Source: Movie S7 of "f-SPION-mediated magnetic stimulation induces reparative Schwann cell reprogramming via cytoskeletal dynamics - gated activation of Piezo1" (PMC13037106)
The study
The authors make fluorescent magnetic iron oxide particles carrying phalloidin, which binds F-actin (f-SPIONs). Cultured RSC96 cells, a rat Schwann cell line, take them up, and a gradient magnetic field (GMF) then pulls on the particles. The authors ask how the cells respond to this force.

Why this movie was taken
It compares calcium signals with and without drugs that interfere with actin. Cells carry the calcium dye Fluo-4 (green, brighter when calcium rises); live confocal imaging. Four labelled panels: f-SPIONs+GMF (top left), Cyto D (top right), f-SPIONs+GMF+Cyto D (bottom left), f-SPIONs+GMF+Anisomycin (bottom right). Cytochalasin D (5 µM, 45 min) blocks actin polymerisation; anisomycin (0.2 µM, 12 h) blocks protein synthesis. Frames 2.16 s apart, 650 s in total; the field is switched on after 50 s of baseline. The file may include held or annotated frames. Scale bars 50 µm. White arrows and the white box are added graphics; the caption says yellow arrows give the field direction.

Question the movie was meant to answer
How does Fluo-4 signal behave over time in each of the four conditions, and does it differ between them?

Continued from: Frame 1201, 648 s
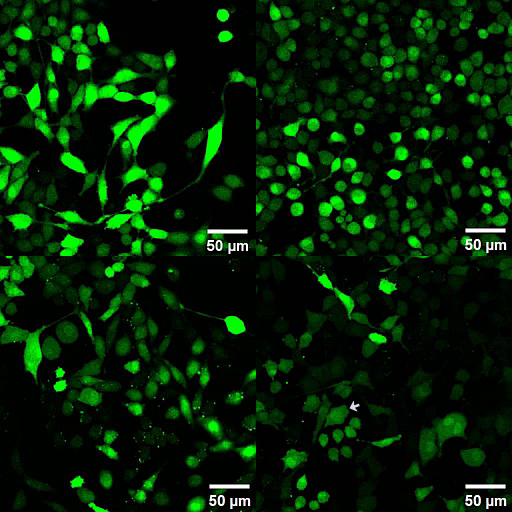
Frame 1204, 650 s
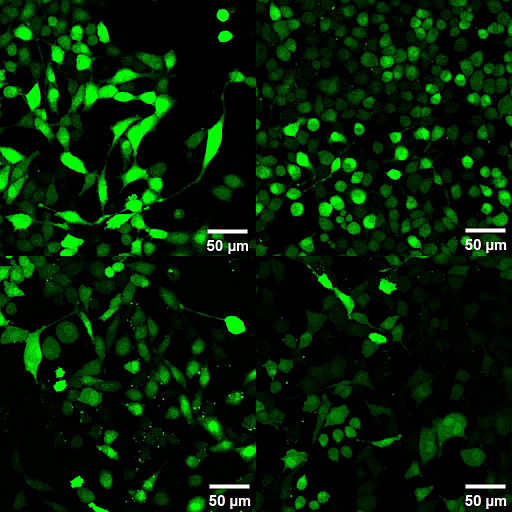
No Schwann cell visibly changes its calcium over this last step. Only the final marker over the angular anisomycin-treated cell disappears; that cell keeps its moderate Fluo-4, the large pair stay raised with bright nuclei, and the other three conditions hold on their end states.

Each condition's sequence stood for about 650 s of recording, so the rises built over minutes. That pace fits slow channel recruitment, ER release or store-operated entry building on an initial pull, rather than channel opening alone. The field graphic came about 50 s into both particle-plus-drug recordings but only about 19 s into f-SPIONs+GMF, so the two drug conditions had a slightly shorter time under the graphic; this half-minute is far too small to explain one widespread response against sparse ones elsewhere.

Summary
Schwann cells keep cytosolic calcium low by pumping it out or into the ER; Fluo-4 brightens when entry or store release outpaces removal. Phalloidin-bearing particles should let a magnet pull on F-actin, which probably passes tension to calcium channels. The conditions play in turn, each about 650 s of recording squeezed into about 162 s of label time. In f-SPIONs+GMF (labels 0–162 s), cells were steady as the field graphic appeared at 5 s; the typical cell then rose to about 1.7 times its start by about 60 s (4 min of recording) and most stayed up, though some fell back. In Cyto D alone (162–324 s), a few cells crept up and the typical cell faded by about an eighth. In f-SPIONs+GMF+Cyto D (324–486 s, graphic at 337 s), about a quarter rose slowly while more than a third faded. In f-SPIONs+GMF+Anisomycin (486–648 s, graphic at 499 s), a small shared bump began before the graphic, a few cells ended higher, and the typical cell lost half its signal. This fits a force route needing intact actin and probably maintained proteins, but the channels and calcium source are not shown.

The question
The conditions differ. At the end of each recording, about 75% of cells in f-SPIONs+GMF were over 30% above their own baseline, against about 9% with Cyto D alone, 14% with f-SPIONs+GMF+Cyto D and fewer than 10% with f-SPIONs+GMF+Anisomycin. The movie answers clearly that the signals differ, but only partly why. In the paper's companion movies, particles or field alone gave no rise, while two other f-SPIONs+GMF fields had about 22% and 46% of cells up over 30%, so this field is a strong example. Limits: one field per condition, a rise already begun by the stated 50 s switch-on in f-SPIONs+GMF, fading in every other condition, no field-off recovery, unequal starting shape and crowding, unmeasured uptake, and display saturation that hides peak size. Before each panel's turn its view is the last frame of its own recording, so those frames cannot serve as baseline.

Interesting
1. Magnet-exposed cells respond individually: neighbours in f-SPIONs+GMF differ in delay, size and duration, with no wave and no order along the field arrow; some fall back to baseline while others still climb (88 versus 160 s). Particle load, actin coupling or channel number could set each threshold. I am fairly sure of the variation, not its cause. Measure particle fluorescence per cell against delay, and block ATP receptors to test signalling between cells.

2. Under f-SPIONs+GMF+Cyto D, cells on the flank away from the magnet gain signal while many in the centre and toward the magnet lose a third or more (336 versus 485 s). Real differences in calcium, dye loss or a tilted focal plane could explain this. The opposite changes are clear; their cause is uncertain. Use a ratiometric dye with z-stacks and a death marker.

3. Large, faint cells gain prominent nuclei as they brighten, both in the round Cyto D pair (336 versus 485 s) and in the flat anisomycin pair (498 versus 647 s), while neighbours fade. Calcium may enter the nucleus, but focus drift or dye partitioning could mimic this. My confidence in nuclear signalling is low. Compare nuclear and cytosolic GCaMP in z-stacks, with and without field.

